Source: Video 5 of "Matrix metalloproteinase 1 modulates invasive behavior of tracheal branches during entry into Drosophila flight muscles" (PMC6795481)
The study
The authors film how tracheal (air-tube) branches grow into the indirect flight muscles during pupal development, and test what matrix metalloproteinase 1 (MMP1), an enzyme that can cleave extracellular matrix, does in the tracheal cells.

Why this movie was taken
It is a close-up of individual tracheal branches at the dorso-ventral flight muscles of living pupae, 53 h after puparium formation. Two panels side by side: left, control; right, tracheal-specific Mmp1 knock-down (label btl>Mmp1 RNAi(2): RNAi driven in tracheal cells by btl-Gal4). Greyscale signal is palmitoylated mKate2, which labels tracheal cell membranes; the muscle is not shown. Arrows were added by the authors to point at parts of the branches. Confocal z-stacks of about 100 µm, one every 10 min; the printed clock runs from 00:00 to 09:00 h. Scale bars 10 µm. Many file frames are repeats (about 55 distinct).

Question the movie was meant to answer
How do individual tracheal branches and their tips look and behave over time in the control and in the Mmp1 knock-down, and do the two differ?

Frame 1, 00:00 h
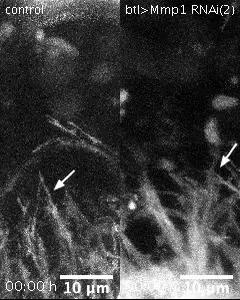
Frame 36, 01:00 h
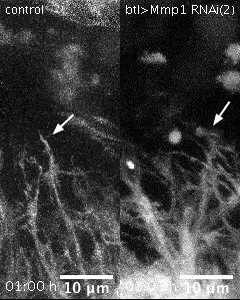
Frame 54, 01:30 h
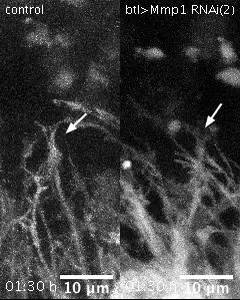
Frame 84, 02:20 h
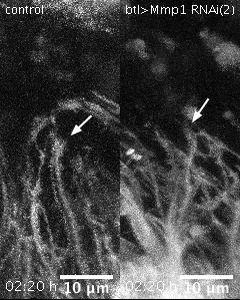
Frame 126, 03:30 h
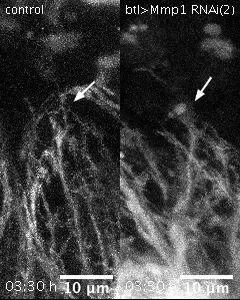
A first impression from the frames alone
Control tracheae travel as a unit with the muscle, while the knock-down base stays almost fixed. Seen: over 9 h the control bundle, branch ends and stalks all shift the same way (11 to 18 µm in my notes), but the knock-down V-shaped stalk base moves only about 1 µm while its tip travels about 20 µm. The summary treats the carrying only as a confounder of speed. It could be a phenotype in its own right. Inference: control branches may already be anchored to or inside the growing fibre, while MMP1-depleted branches crawl over a surface that slides beneath them. Mechanical coupling would then be a readout of invasion. Alternatives are a knock-down base close to a fixed trunk, a different depth, or a muscle that moves less in that pupa.

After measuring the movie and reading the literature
Air tubes move with muscle in both genotypes
In the one control and one enzyme-depleted pupa filmed, the air tubes are almost still next to the air sac and shift outward further from it, so the apparent contrast comes mainly from comparing different places on muscles that expand by different amounts.

The reader saw control air tubes all shifting the same way over nine hours while the base of the Mmp1-depleted stalks hardly moved, and asked whether only control branches are gripped by the growing muscle. Two limits come first: there is one pupa per genotype, and slip inside the muscle cannot be measured in these projections.

The displacements are partly there. In control, features move about 10-16 µm near the muscle margin but only 2-6 µm at the bottom of the frame: a stretch, not a rigid shift. The knock-down base moves about 1-2 µm at reliably tracked points, while its tip travels about 20 µm.

What the close-up hides is where each panel sits. Both are stationary crops of Video 4, which also shows the muscle. There the knock-down base lies on the air sac, the anchored source of the branches; the control crop stops at least about 18 µm short of it. The reader compared a base with mid-branches.

At matched distance the contrast at the base disappears. From the air-sac edge out to 30 µm, control tracheae in the crop columns move -0.9 to 2.4 µm (50 landmarks) and knock-down 0.0 to 2.2 µm (41 landmarks), alike in 4 of 4 bins. Further out control moves more, 7.9 against 4.9 µm at 40-60 µm. So does its muscle: the margin shifts 21-22 µm in 3 of 3 control crop strips and 6-8 µm in 3 of 3 knock-down strips. Tracheae near the margin move a median 0.79 of the margin shift in each genotype (5 control and 7 knock-down strips, few landmarks each). The reader's stated refutations, stalks that move with their muscle or a muscle that moves little, are largely met.

Several results cut the other way. Left of the crop, control tracheae move much more than knock-down ones at equal distance, though some sac edges there were misdetected. Two knock-down strips lag the margin by about half, as does one control strip. In an earlier version two of three knock-down bands did not match their margin. Video 3 shows larger shifts in control. These fit different muscle expansion, but do not exclude weaker coupling.

Why the muscles expand differently is untested. The control crop covers fibre ends aligned with the branches (about 85°), the knock-down obliquely running fibres (about 34°), so fibre growth, known at this age from dorsal muscles, would project differently. A real effect on muscle growth remains possible.

The paper does not describe co-movement in the passages and figures examined, and reports that depleted cells still enter the muscle. What survives is a caution: tip speeds here should be measured relative to the growing fibre.

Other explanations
(1) MMP1-depleted branches crawl over a sliding muscle (about 7%). For: base fixed while tip moves 20 µm; in knock-down strip x 180 tracheae move 9.9 µm and the margin 17.7 µm (0.56), in x 240 3.7 and 7.7 µm (0.48); earlier band x 150-200 gave 10.4 vs 19.2 µm, although a check gave only ~7-8 µm of margin there. Against: a control strip also gives 0.48; medians equal (0.79, 0.79); the fixed base is the same in control at matched distance; paper says depleted cells enter by membrane invaginations. 
(2) Tracheal MMP1 loss reduces muscle expansion non-autonomously (about 5%). For: smaller margin shift in all 3 crop strips, and tracheae move less at x<240. Against: one pupa each, different fibre angle; untested. 
(3) Whole-sample drift or moving crop (under 3%): air-sac landmarks in control crop columns move about 1 µm, crop offset constant.

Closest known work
PMC6795481 (opened): same movies; no co-movement analysis; says Mmp1-depleted cells enter via membrane invaginations. PMC6005683 (passages opened), nearest for the cause: flight muscle fibres elongate from about 480 µm at 48 h to 590 µm at 56 h and thicken afterwards; no tracheae in the passages read, dorsal rather than dorso-ventral muscle. PMC7815313 (passages opened): length and cross-section grow after 48 h. PMC13260368 (passages opened): embryonic tracheal trunks displaced with epidermis through shared matrix; same principle of coupling, different tissue and stage. PMC7780124, PMC4547500 (search abstracts only): axons stretched by growing tissue. Left as new: only the measurement that pupal flight-muscle tracheae shift in proportion to distance from the air sac, in 2 pupae; no MMP1 effect.

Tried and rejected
Chained optical flow drifted (patches up to 42 µm). Paired muscle-texture tracking gave slip 5.1 µm in control (n 55) and 1.6 µm in knock-down (n 50), opposite to the proposal, but muscle texture is biased toward zero by static shading, so it is weak. A first distance analysis set zero distance from the motion fit itself, which is circular; replaced by a check. In a check the extrapolated tracheal shift matched the margin in the crop bands (16.5 vs 19.2 control; 5.3 vs 5.4 knock-down) and in the other control bands, but not in the other two knock-down bands (10.4 vs 19.2; 6.9 vs 0.8 µm); per-strip margins in checks show those margins were unstable. Automatic sac edge failed in control strips x 140 and 160, which contaminates the control x<240 and 'all' bins; knock-down sac edges vary by up to 40 px between strips and times. Video 3 first run empty; coarser run: control tracheae 10-24 µm toward the left away from the sac, knock-down 0-8 µm; a difference I cannot assign to slip (tracheal-muscle mismatch 4.1 µm control, 2.3 µm knock-down).

